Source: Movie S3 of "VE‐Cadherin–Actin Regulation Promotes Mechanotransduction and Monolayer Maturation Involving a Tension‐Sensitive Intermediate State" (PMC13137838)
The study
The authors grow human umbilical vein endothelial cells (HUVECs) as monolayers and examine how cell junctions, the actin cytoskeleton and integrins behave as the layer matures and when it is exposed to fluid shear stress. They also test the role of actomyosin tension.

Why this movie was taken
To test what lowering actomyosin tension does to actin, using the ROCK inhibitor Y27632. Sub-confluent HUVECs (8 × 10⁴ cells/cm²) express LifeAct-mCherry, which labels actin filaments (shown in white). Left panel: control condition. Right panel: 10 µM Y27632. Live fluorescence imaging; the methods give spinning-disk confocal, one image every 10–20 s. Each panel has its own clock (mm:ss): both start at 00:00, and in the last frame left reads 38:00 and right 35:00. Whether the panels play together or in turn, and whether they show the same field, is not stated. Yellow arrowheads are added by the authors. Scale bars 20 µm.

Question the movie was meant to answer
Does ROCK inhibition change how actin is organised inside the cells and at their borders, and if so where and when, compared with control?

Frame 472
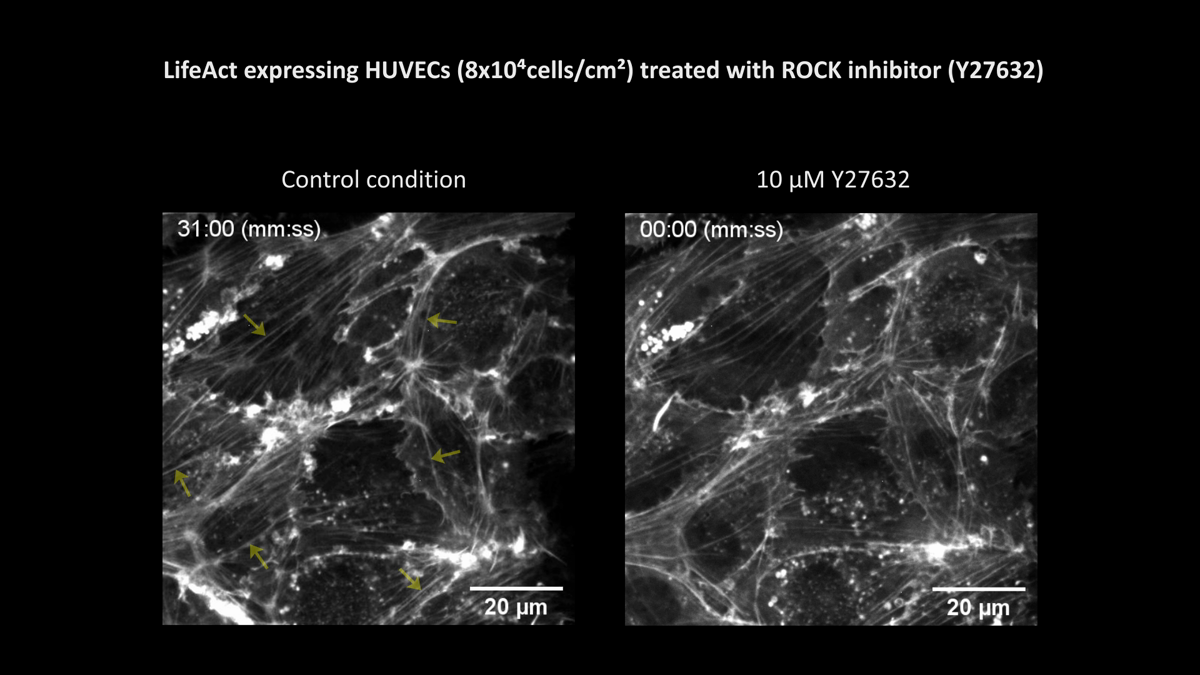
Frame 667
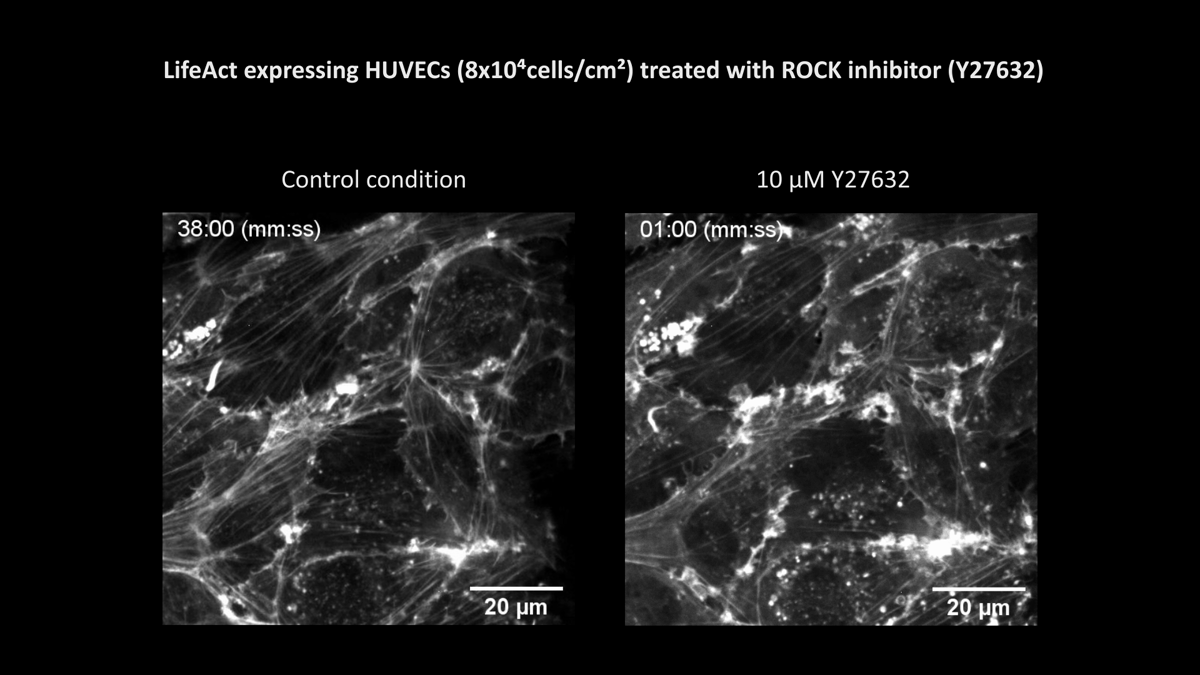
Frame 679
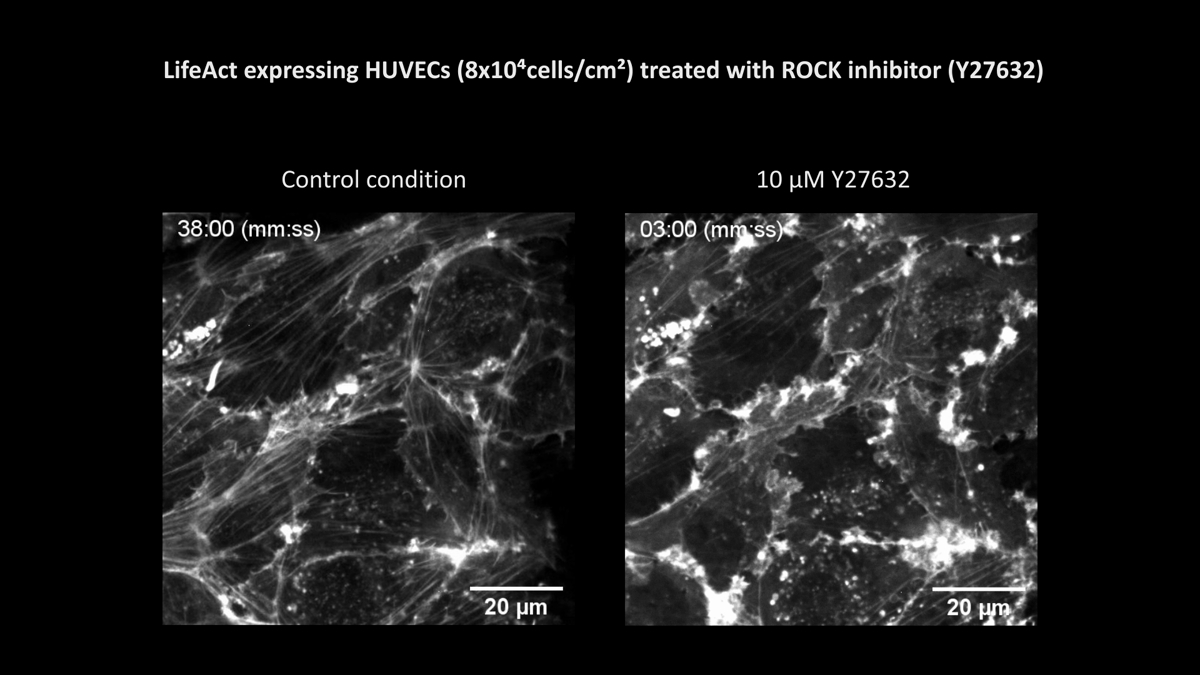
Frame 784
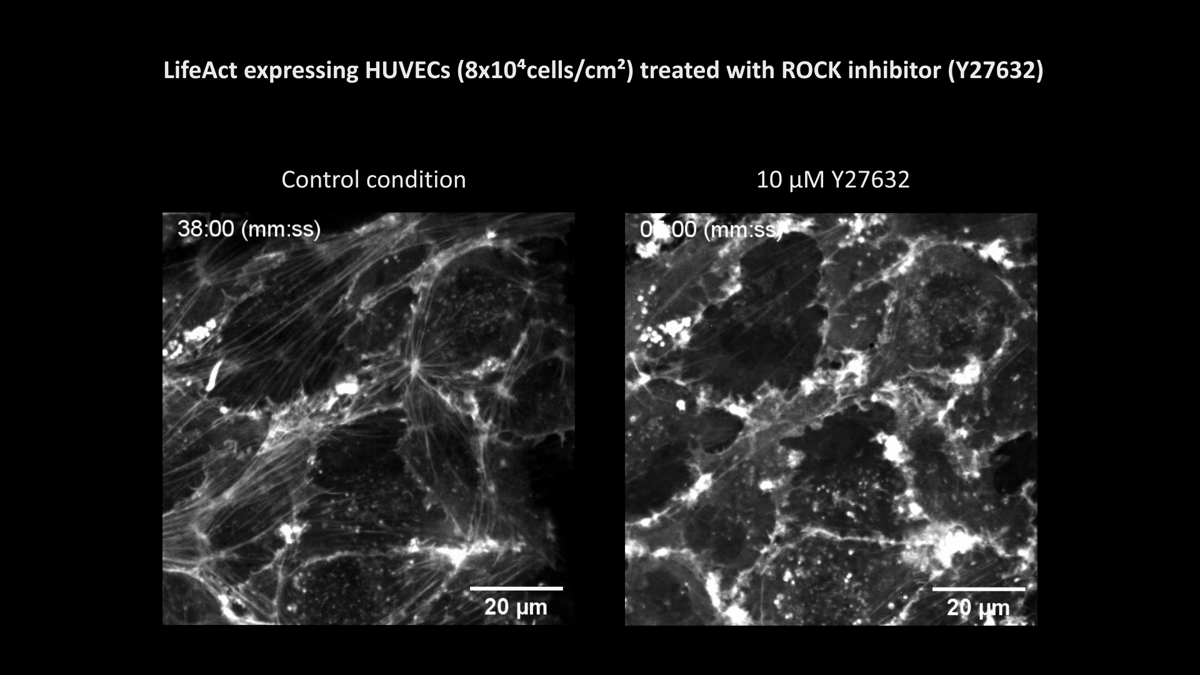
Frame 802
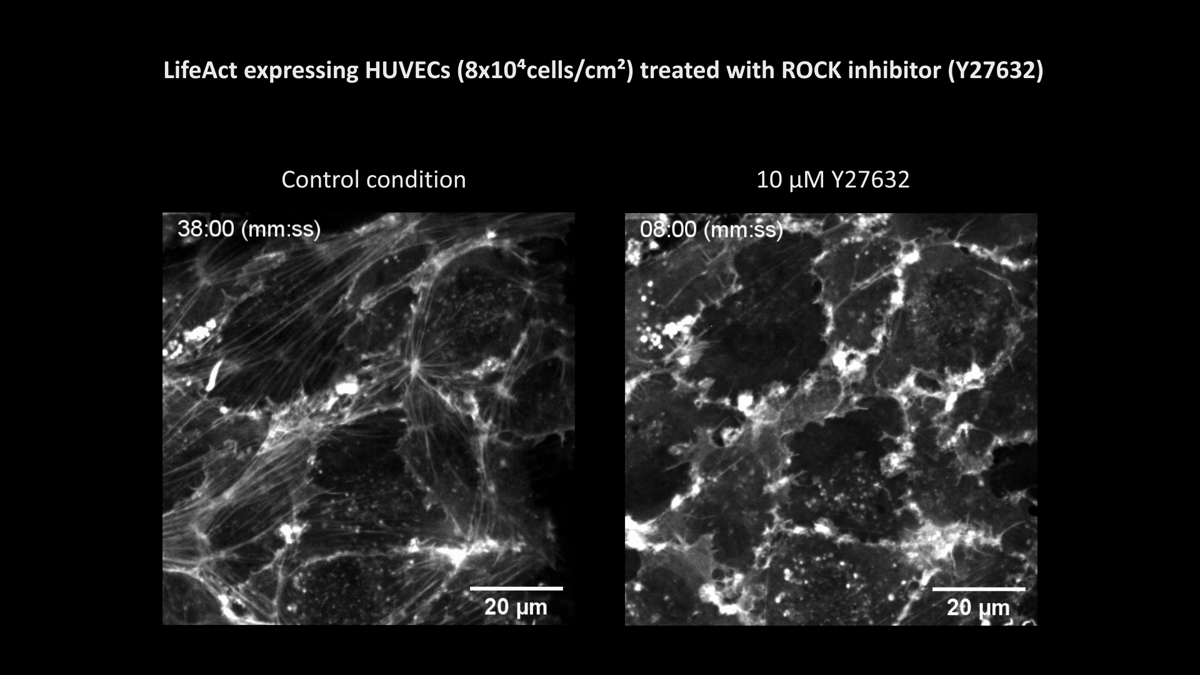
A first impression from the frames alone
Border protrusion surges within a minute of the drug clock starting, while most long fibres are still standing. Seen: at 00:00 the cells have fibres, a node and a cable. At 01:00 ruffled and ring-shaped actin lines many borders, yet most long fibres remain; by 03:00 the node and fan fade and protrusions reach nearly every contact. The notes measured actin-dense area rising from 5.0% to 8.6% by 01:00, above control's 3.6 to 7.3%, and aligned fibres falling from 42% to 34%. Known: ROCK supports myosin light chain phosphorylation and can antagonise Rac. Inference: protrusion does not need prior dismantling of stress fibres. ROCK may restrain Rac or Arp2/3 locally at borders, or a small tension drop may suffice. The order of fibre weakening and protrusion is unresolved at one image per minute, and a medium-addition disturbance is possible.

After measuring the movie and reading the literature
Blocking ROCK triggers border protrusions before fibres vanish
In the first image after the drug clock starts, in the one field filmed, blood-vessel lining cells have pushed out bright actin ruffles along many contacts while long contractile fibres are still visible, but some fibres are already fading, so the movie does not show that protrusion comes first.

What this movie cannot do comes first. It holds one drug addition in one field, no vehicle control, no tension or Rac readout, and one image per labelled minute. The cause of the burst and its order relative to fibre weakening are therefore untested. Neither other movie contains the drug.

Endothelial cells in a loose layer hold tension in long stress fibres and repeatedly push small actin sheets over their neighbours. Between drug 00:00 and 01:00, ruffles and rings appear along the cable, the central cell's left border and below the star-shaped node. In that step 6.0% of the area brightened; none of 38 control steps exceeded 3.15%. Newly occupied area was 3.0%, control maximum 1.35%. This continues for several minutes. The first reader's claim that the actin-dense level at 01:00 exceeds control fails: 8.3% against a control maximum of 8.4%. The jump is exceptional, the level is not.

Long fibres are still visible at 01:00. In 2 of 5 regions they are already reliably weaker: 74% in the upper-left cell and 50% in a small lower-left window. A third region fell but rebounded. The fan fell only within control variation, and the cable did not fall. By 3 minutes the upper-left is at 45% and the cable at 60%. A whole-field line measure, muddied by puncta, was still within control at 1 minute. General blur is unlikely because puncta do not dim overall, but focus or acquisition differs between panels, and a small focal shift could add to the fading.

So, in this field, protrusion does not wait for complete dismantling of visible fibres. Nothing shows that it precedes loss of fibre tension. In fibroblasts the same inhibitor gives immediate fibre loss with lamellipodial protrusion, so roughly parallel onset is the simplest reading.

Against a pure drug effect: the field moved about 3.4 um before the drug series, and apparent gain from the last control image to drug 00:00 is already 4.3%, partly from imperfect alignment. DMSO alone quickly lowers resistance to about 0.92 in Fig. 6g. Some control labels may not be true minutes. The sustained burst and lasting fibre loss favour the drug.

The paper already reports the event: fibres dissociate within minutes with increased junctional lamellipodia, shown in this field at 03:00, and it proposes a Rho/Rac balance. What remains is the unprinted 01:00 image and approximate rates. The 10-20 s imaging named in Methods could settle the order, if such data exist.

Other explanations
1. Vehicle addition or handling: about 0.2 as main cause of the 01:00 step, 0.45 as some contribution. For: 3.4 um shift between panels; gain from control 38:00 to drug 00:00 is already 4.31%, above the control max 3.15%, though realignment there is imperfect; static + DMSO alone drops resistance to about 0.92, with an early slope near the Y27632 curve, read by eye. Against: high gain persists in the next three steps and fibre loss lasts.
2. Ordinary fluctuation: below 0.03; 0 of 38 control steps reach it, with the caveat that a few control labels may not be true minutes.
3. Acquisition or focus change: below 0.05 for the ruffles, which change shape and occupy new area; about 0.2 as a contributor to the early fibre fading, because puncta brighten as fibres fade in two of three puncta regions.
4. Rac release independent of tension: about 0.3; not separable here.
5. Actin monomer freed by fibre breakdown: about 0.1 as main cause of the first minute; not excluded, since 2 of 5 regions are already weaker.
6. More than one real minute between the first two drug images: about 0.1; labels cannot settle it.

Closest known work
Nearest: PMC13137838 (source, opened), same field, same JAIL increase with fibre loss at 3 min. Left as new: only the 01:00 image and approximate rates.
Nearest elsewhere: PMC4766498 (opened, passages), Y-27632 on REF52 fibroblasts with Lifeact; immediate loss of radial fibres with strong lamellipodial protrusion, biosensors for RhoA, Rac1 and Cdc42; it says Rac1 and RhoA zones overlap in Y-27632-evoked protrusion. Differs: fibroblasts, 2-min images, no cell-cell contacts studied.
PMC4320108 (opened, passages): local lamellipodia in confluent endothelium with GFP-actin; ROCK passages found were background and references.
PMC7815704 (opened, passages): JAIL review; the search hit only its reference list, which cites PMC3639391 on tension release and ventral lamellipodia. PMC3639391 could not be opened.
PMC12454053 (opened, no match for the inhibitor).
PMC5738342 and PMC6119192 (not opened; abstracts): endothelial junctional lamellipodia, no acute ROCK inhibition in the abstract.

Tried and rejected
A skeleton-based line filter found almost no fibres even in control and was discarded. A second version also traced puncta (chance level 0.61); it shows no fibre loss outside control at 1 min, reported above but not relied on. Fixed regions with along-axis minus across-axis signal were used instead, checked on late upper-left frames where fibres are visibly gone (0.04-0.07 at 20-30 min). The central floor and one upper-left subwindow fluctuate too much to interpret. The claim that the 01:00 actin-dense level exceeds control was rejected on two thresholds. The first version of this report said most fibre regions weaken by 01:00; the count is 2 of 5 reliable, so it was narrowed. Movie S1 shear onset was measured (largest bright gain 1.20% per shown frame) and judged not comparable.

